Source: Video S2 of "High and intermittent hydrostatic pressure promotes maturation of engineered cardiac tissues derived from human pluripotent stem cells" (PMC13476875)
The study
The authors build engineered cardiac tissues (ECTs) from human iPSC-derived cardiomyocytes, endothelial cells and mural cells in collagen I and Matrigel, cast in PDMS molds. They test what intermittent hydrostatic pressure (50 kPa, 1 h/day for 3 days after 2 weeks of culture) does to them.

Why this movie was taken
It is the pacing test of an ECT without pressure training (control). The view is a single panel of real-time light microscopy, with no fluorescent marker mentioned. Electrical pulses (30 V peak-to-peak, 4 ms wide) are given at intervals shortened from 1,000 to 700 ms; blue text prints the interval while stimulation is on. Motion amplitude was measured from such videos with MUSCLEMOTION. The iPSC line, frame interval and scale are not stated, nor whether this is before or after the training period.

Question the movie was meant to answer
Does the size of the tissue's contractions depend on the pacing interval, and if so how?

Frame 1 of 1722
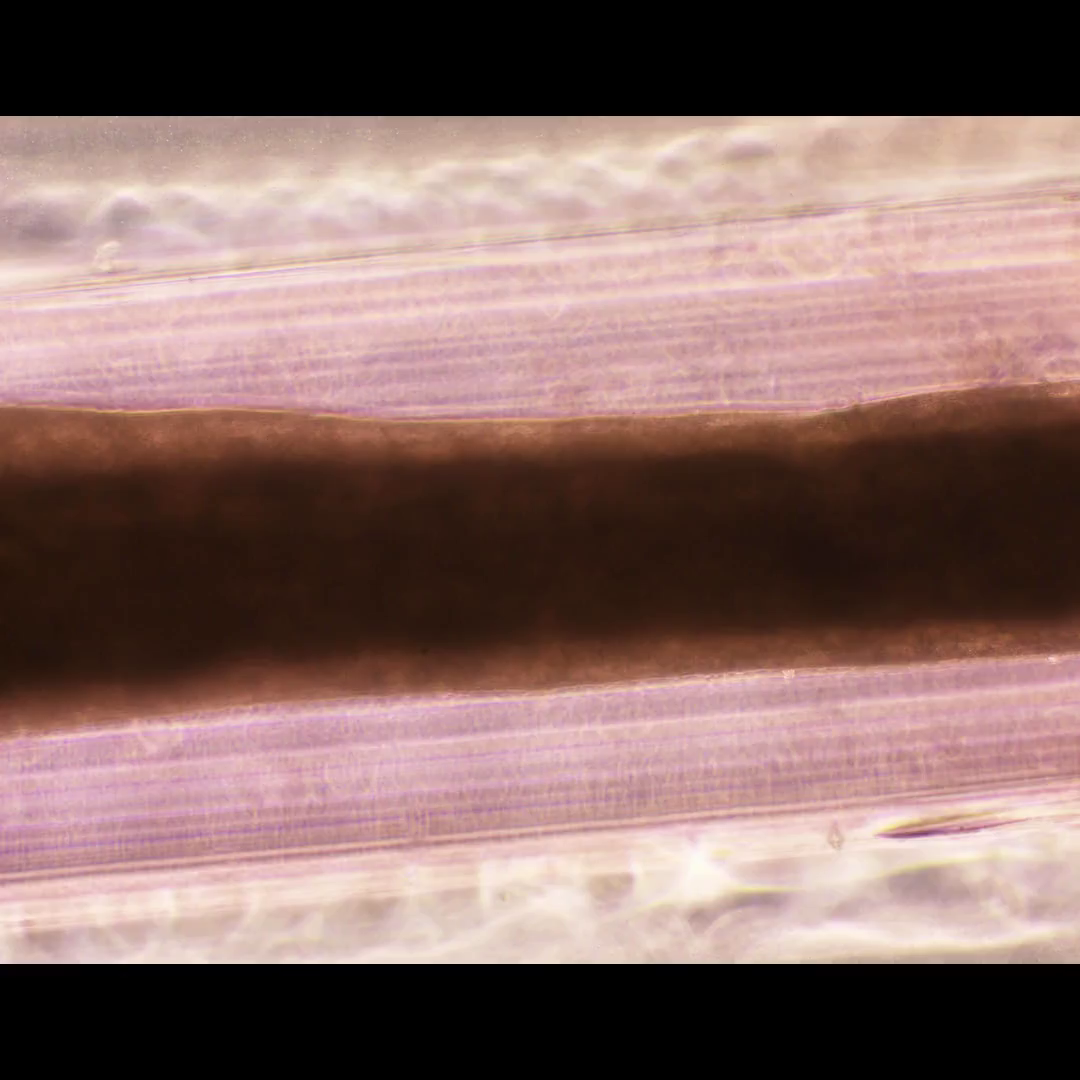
The living part here is a cable of human iPSC-derived cardiomyocytes, endothelial cells and mural cells that has compacted its collagen I and Matrigel into a dense strip. The strip is thick enough to block most transmitted light, so only its thinner margins show texture and individual cells cannot be resolved. Its edges are smooth and continuous, consistent with a cohesive tissue under lengthwise tension; the streaked bands alongside are probably the PDMS mold.

In such tissue, an action potential spreads between coupled cardiomyocytes and opens L-type calcium channels. The entering calcium, amplified to some degree by sarcoplasmic reticulum release, binds troponin and lets myosin pull on actin. SERCA and the sodium-calcium exchanger then clear the calcium, and the strip relaxes.

Pacing from 1,000 to 700 ms (60 to about 86 beats per minute) probes how this cycle copes with less recovery time. Non-failing adult human myocardium typically contracts more strongly at faster rates. Rising calcium stores accompany this [PMC7511828], although the trend persists when the stores are blocked [PMC6198135]. Immature iPSC-derived tissue often weakens instead, as in engineered tissue held at fixed stretch [PMC8120210]. Motion amplitude reports shortening, only a proxy for force.

This frame carries no stimulation label at all, so it does not say whether pulses are being given. One frame cannot show whether the tissue is resting or beating spontaneously.

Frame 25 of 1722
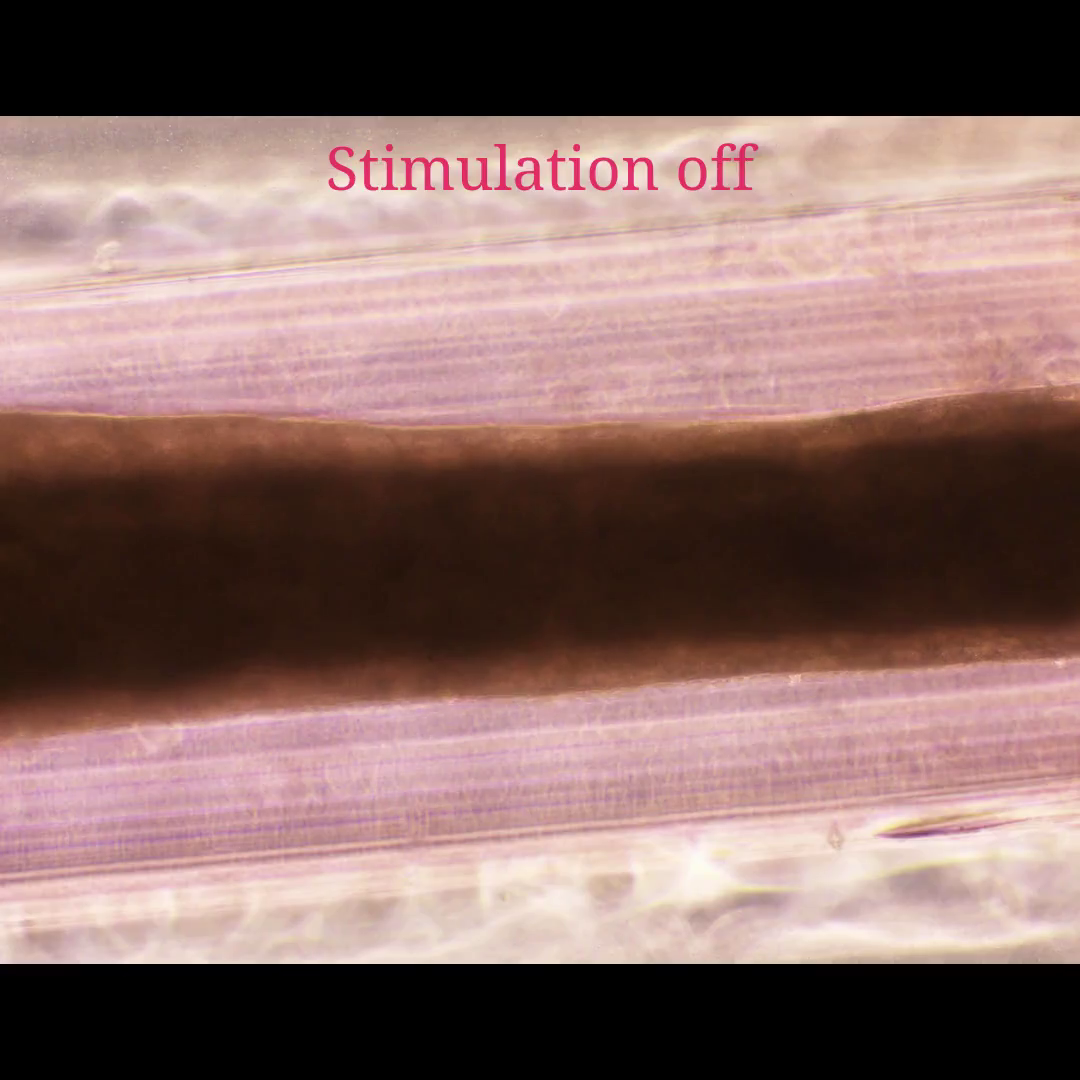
The tissue contracts while no pacing is indicated. The strip holds still through most of this interval, then within the last few frames shifts abruptly while "Stimulation off" is displayed. Both edges move the same way, with a lengthwise slide, while the mold beside them stays put, so this is tissue movement rather than stage drift. It answers the question left open at frame 1 in part: the tissue can fire without a labelled pulse, but a spontaneous rhythm needs a second beat.

The strip's width barely changes, so this segment is mostly being carried sideways. Probably the anchored, slightly curved cable tightens as its cardiomyocytes shorten, or a stronger region out of view pulls on it.

Automaticity is common in iPSC-derived cardiomyocytes. Low inward-rectifier current (IK1), which would otherwise stabilize resting potential, and pacemaker (HCN) current are the usual explanation [PMC6990378]. Low IK1 is not universal, though: engineered tissue from one line had atrial-like IK1 [PMC5918194] and still beat spontaneously. One depolarizing group can fire its coupled neighbours. Pacing will have to outrun any intrinsic rhythm to control the rate. Relaxation has not yet been seen.

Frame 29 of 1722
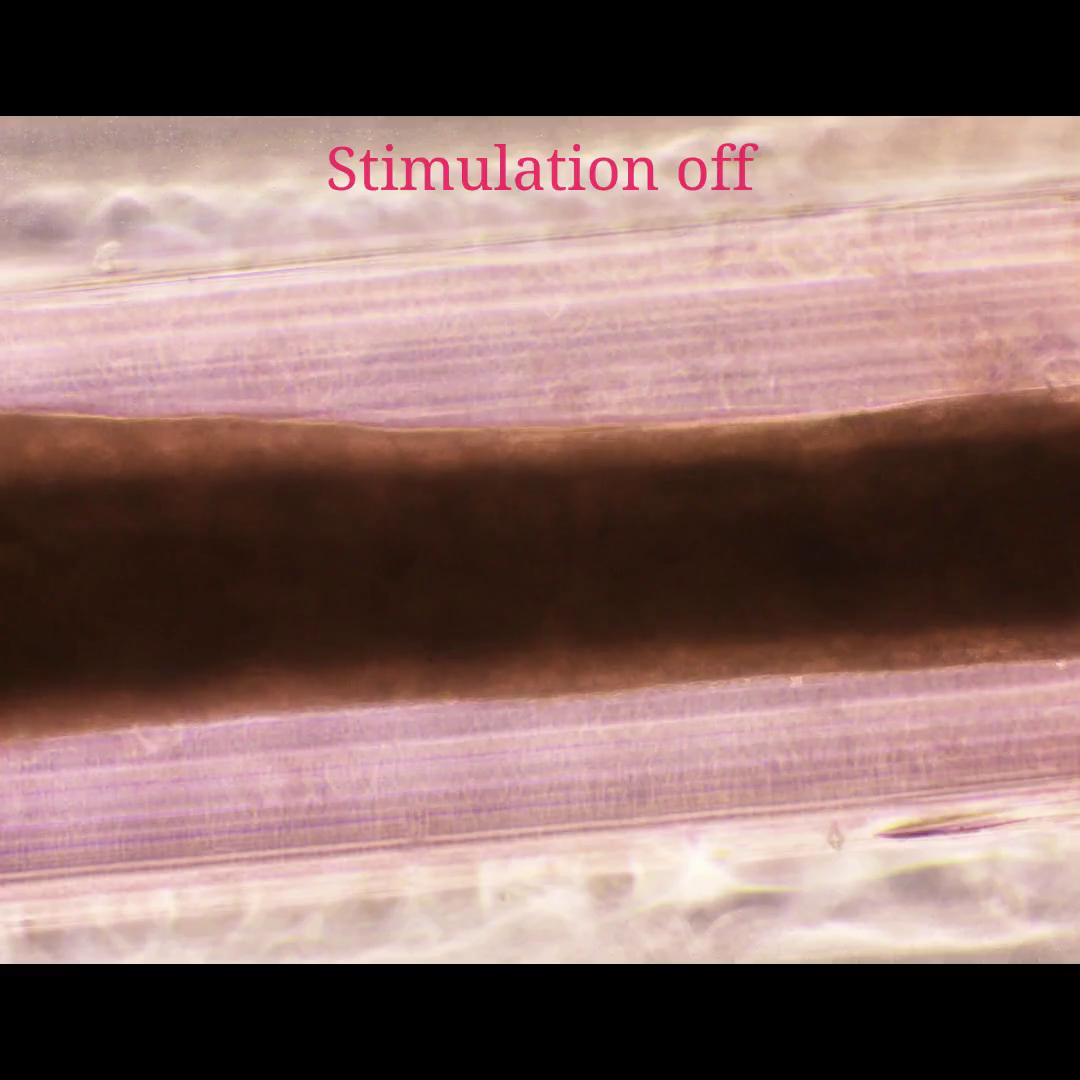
The tissue is still shortening in its unpaced contraction, with "Stimulation off" still displayed. Both margins lie further from rest at frame 28 than at 25 along the whole visible strip, and the surrounding mold stays still. The movement is already slowing: the margins covered about twice the distance in the three frames before 25 as in the three after. That pattern fits myosin still cycling on calcium-activated thin filaments as the contraction nears its peak.

The strip keeps its width, so this segment is again carried along as a unit, and any local thickening from shortening is too small to see.

Slowing can come from the rising pull of the stretched matrix and mold attachments, or from calcium already starting to fall as SERCA and the sodium-calcium exchanger take it up; calcium is not imaged, so the two cannot be separated. Relaxation still lies ahead. The interval to a second beat would give the intrinsic rate that pacing must overcome.

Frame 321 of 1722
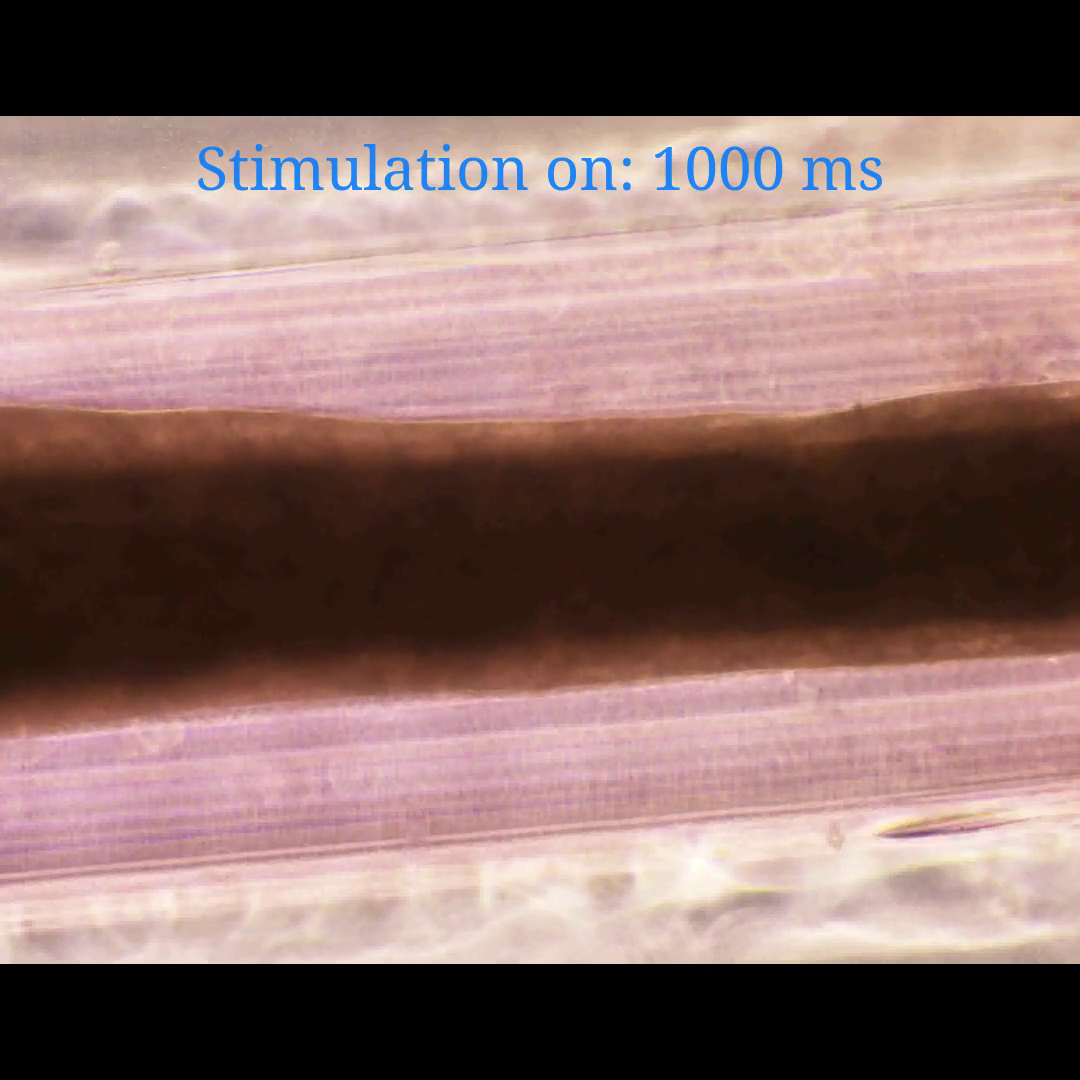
The tissue now beats in step with the 1,000 ms pacing. The first unpaced contraction relaxed by about frame 46, and the cable then lay quiet until about frame 89. From there it beat eight times about 30 frames apart, which matches 1,000 ms if the movie runs at 30 frames per second. So regular a train after a long quiet gap supports one-to-one capture, probably because each field pulse brings cardiomyocytes to sodium-channel threshold. The frame rate is unstated and the pulses are unseen, so a spacing that shortens with the interval would be stronger proof. The first beat on this spacing falls before the pacing label appears, so the label may lag the pulses.

Each beat shortens over about 9 frames, returns over about 12, and leaves roughly a third of the cycle at rest. Fast shortening with slower recovery fits a rapid calcium rise, then calcium removal and elastic recoil; calcium itself is not imaged. The rest is a reserve that shorter intervals will reduce.

The margin moves by about 4% of the strip's width and by nearly the same amount each beat. Width itself changes by 1% or less, so the segment is still mainly carried sideways.

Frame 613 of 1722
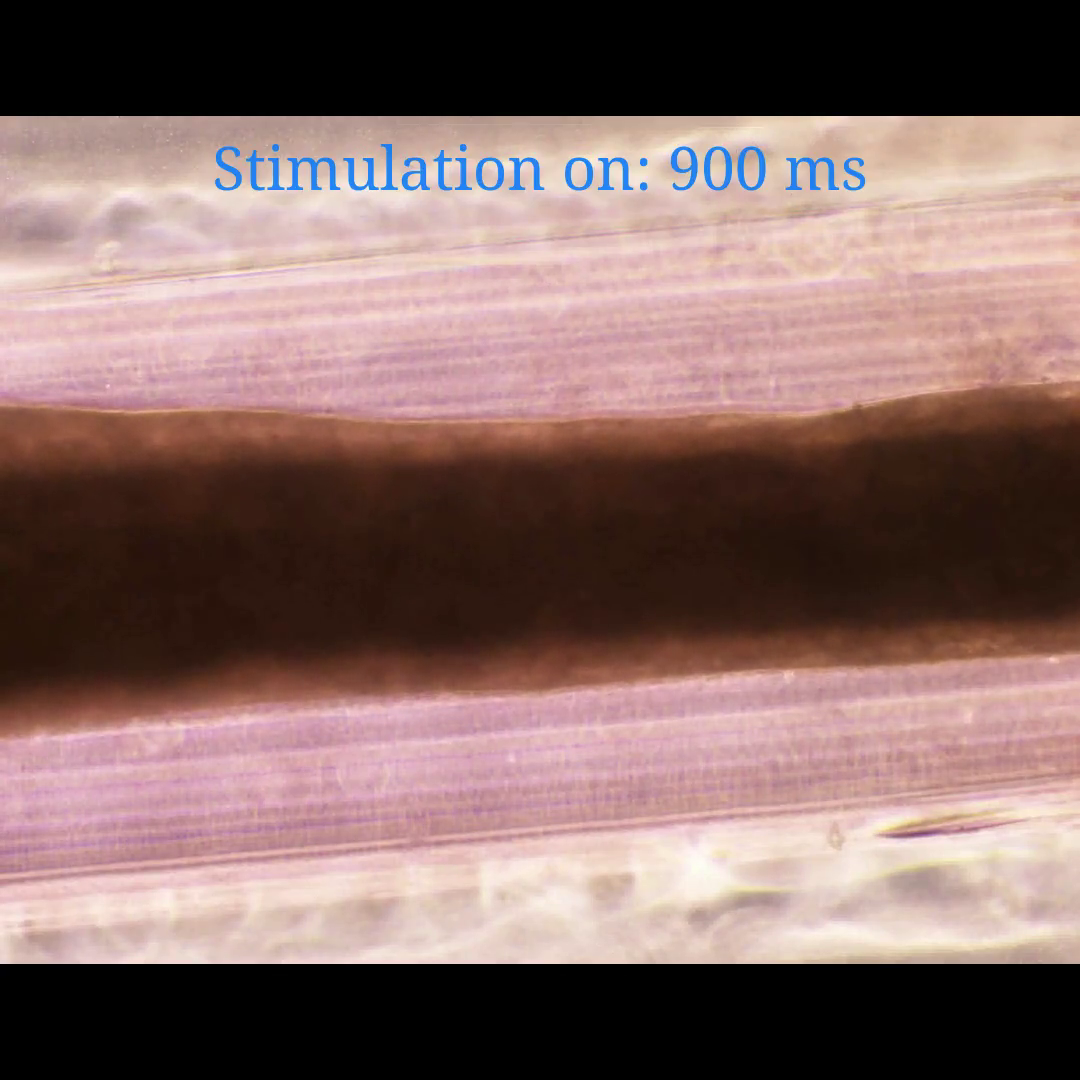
The tissue leaves the 1,000 ms train, idles on its own rhythm, and is taken up again at 900 ms (about 67 beats per minute). Three more beats come about 30 frames apart, the last near frame 387. The cable is then quiet for about 70 frames before two unpaced beats, near 458 and 502. These show recurring spontaneous activity, slower and less regular than the paced train.

Beats near 564 and 591 are 27 frames apart, as 900 ms predicts from 30 frames at 1,000 ms, which strengthens the case for capture. The first comes while "Stimulation off" is still printed, so the label again seems to follow the pulses.

The newest beat shortens over 6 to 9 frames, returns over about 12, and lies still before the next one starts near 616. Calcium removal and elastic recoil are therefore probably still finishing in time, and the shorter interval has come mostly out of rest. The strip regains its outline, with only a trace of the displacement left.

At most sites along the margin, the beat 27 frames after its predecessor is smaller than the one that followed about 60 frames of quiet. This could mean that channels and calcium stores had recovered further after the longer rest, but two beats are too few to give the dependence on rate.

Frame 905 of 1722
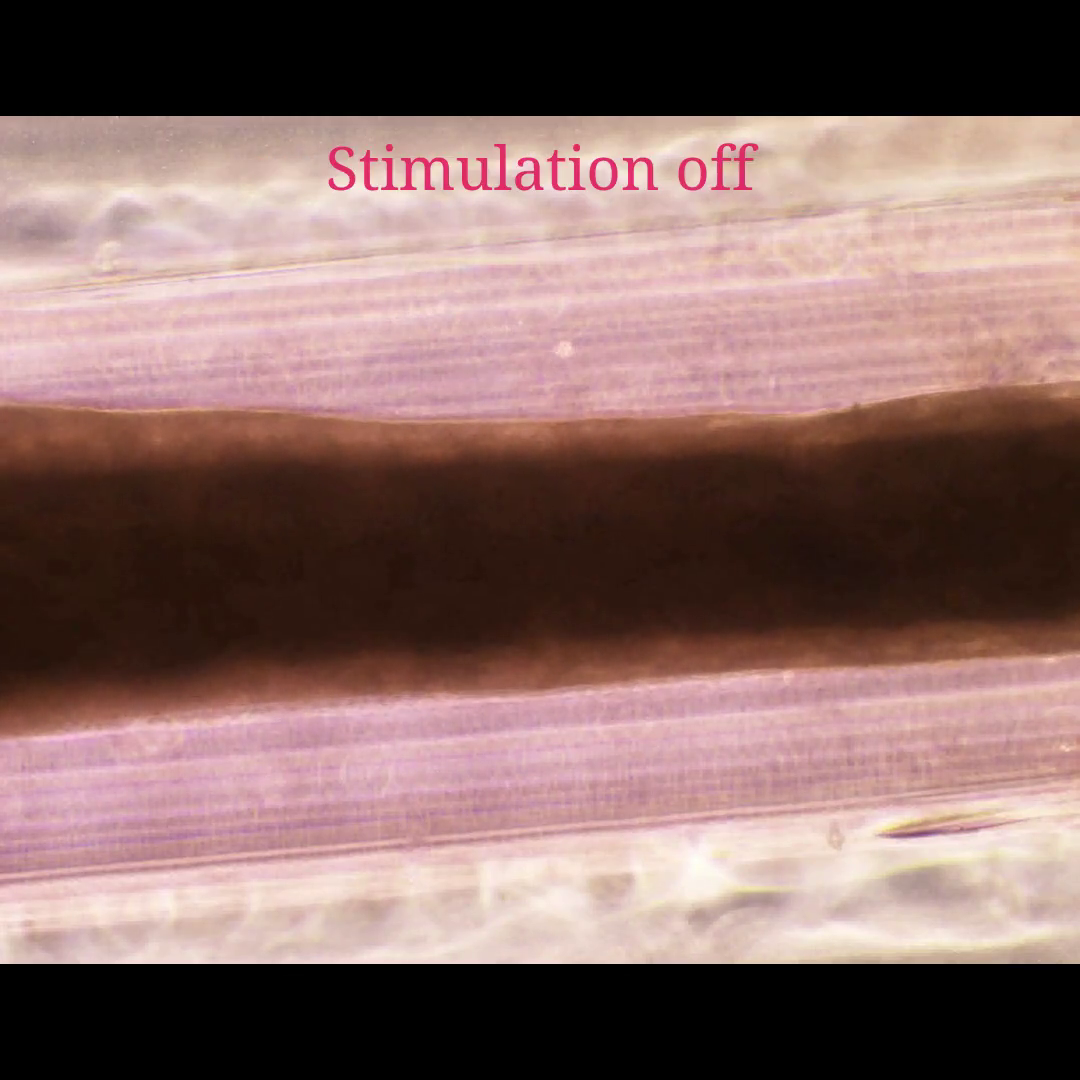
The tissue follows the 900 ms train to its end, falls silent, and then fires on its own. Eight more beats come about 27 frames apart, the last near frame 805, without visible alternation or beat-to-beat decline. A 10% shorter interval giving a 10% shorter beat spacing is strong evidence for one-to-one capture.

The cable is then still for about 80 frames. For roughly the first 36 of these 900 ms remains printed, so pulses probably ended before the label did. The silence could include overdrive suppression, in which sodium loading during pacing drives the sodium pump and delays the next spontaneous depolarization, but the tissue also paused for about 65 frames before any pacing.

The unpaced beat begins near 884, peaks near 892 and is almost back at rest by 905, so pacing has left no lasting shortening or loss of attachment.

Contraction size now begins to show a dependence on interval. Margin excursion in the 900 ms train averages about 3 to 9% less than at 1,000 ms at five of six sites, while this unpaced beat, after a long rest, is a little larger than the paced ones. That direction fits incomplete recovery of calcium channels or calcium release at the shorter interval, although a change this small needs the faster trains to confirm it.

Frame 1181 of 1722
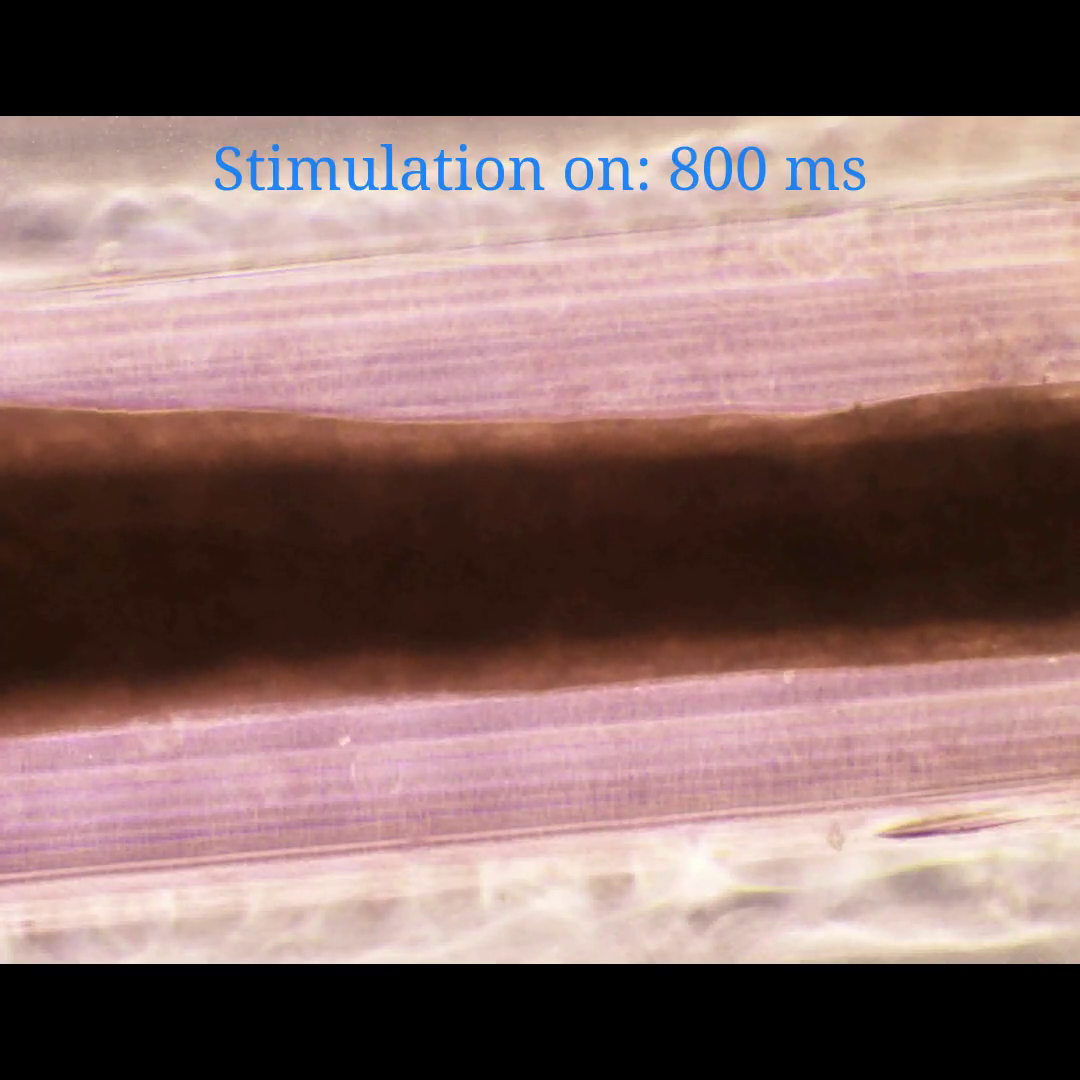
The tissue is captured at 800 ms (75 beats per minute) and contracts less per beat than at 1,000 ms. Unpaced beats near frames 930 and 999 come first. A contraction near 1018 then interrupts the relaxation of the one at 999, only 19 frames later. It is probably the first pulse of the new train, although the label is not yet shown. The margins reach nearly the same position as in the previous beat but start partly displaced, so the added excursion is about a quarter smaller. The cardiomyocytes were thus excitable again within about 630 ms at 30 frames per second, before they had mechanically relaxed.

Six more beats follow about 24 frames apart, as 800 ms predicts, so capture is now well supported. In the latest, the margins shift between 1159 and 1165, stay displaced until about 1174 and are back by 1177 to 1180. The shorter interval has again come mainly out of rest.

Margin excursion is about 6 to 20% below that at 1,000 ms, depending on the site. The margin still comes close to its quiet position between beats, so the loss is not mainly sustained shortening. Less calcium release per beat, from stores or channels that have not fully recovered, is a likely cause; calcium is not imaged.

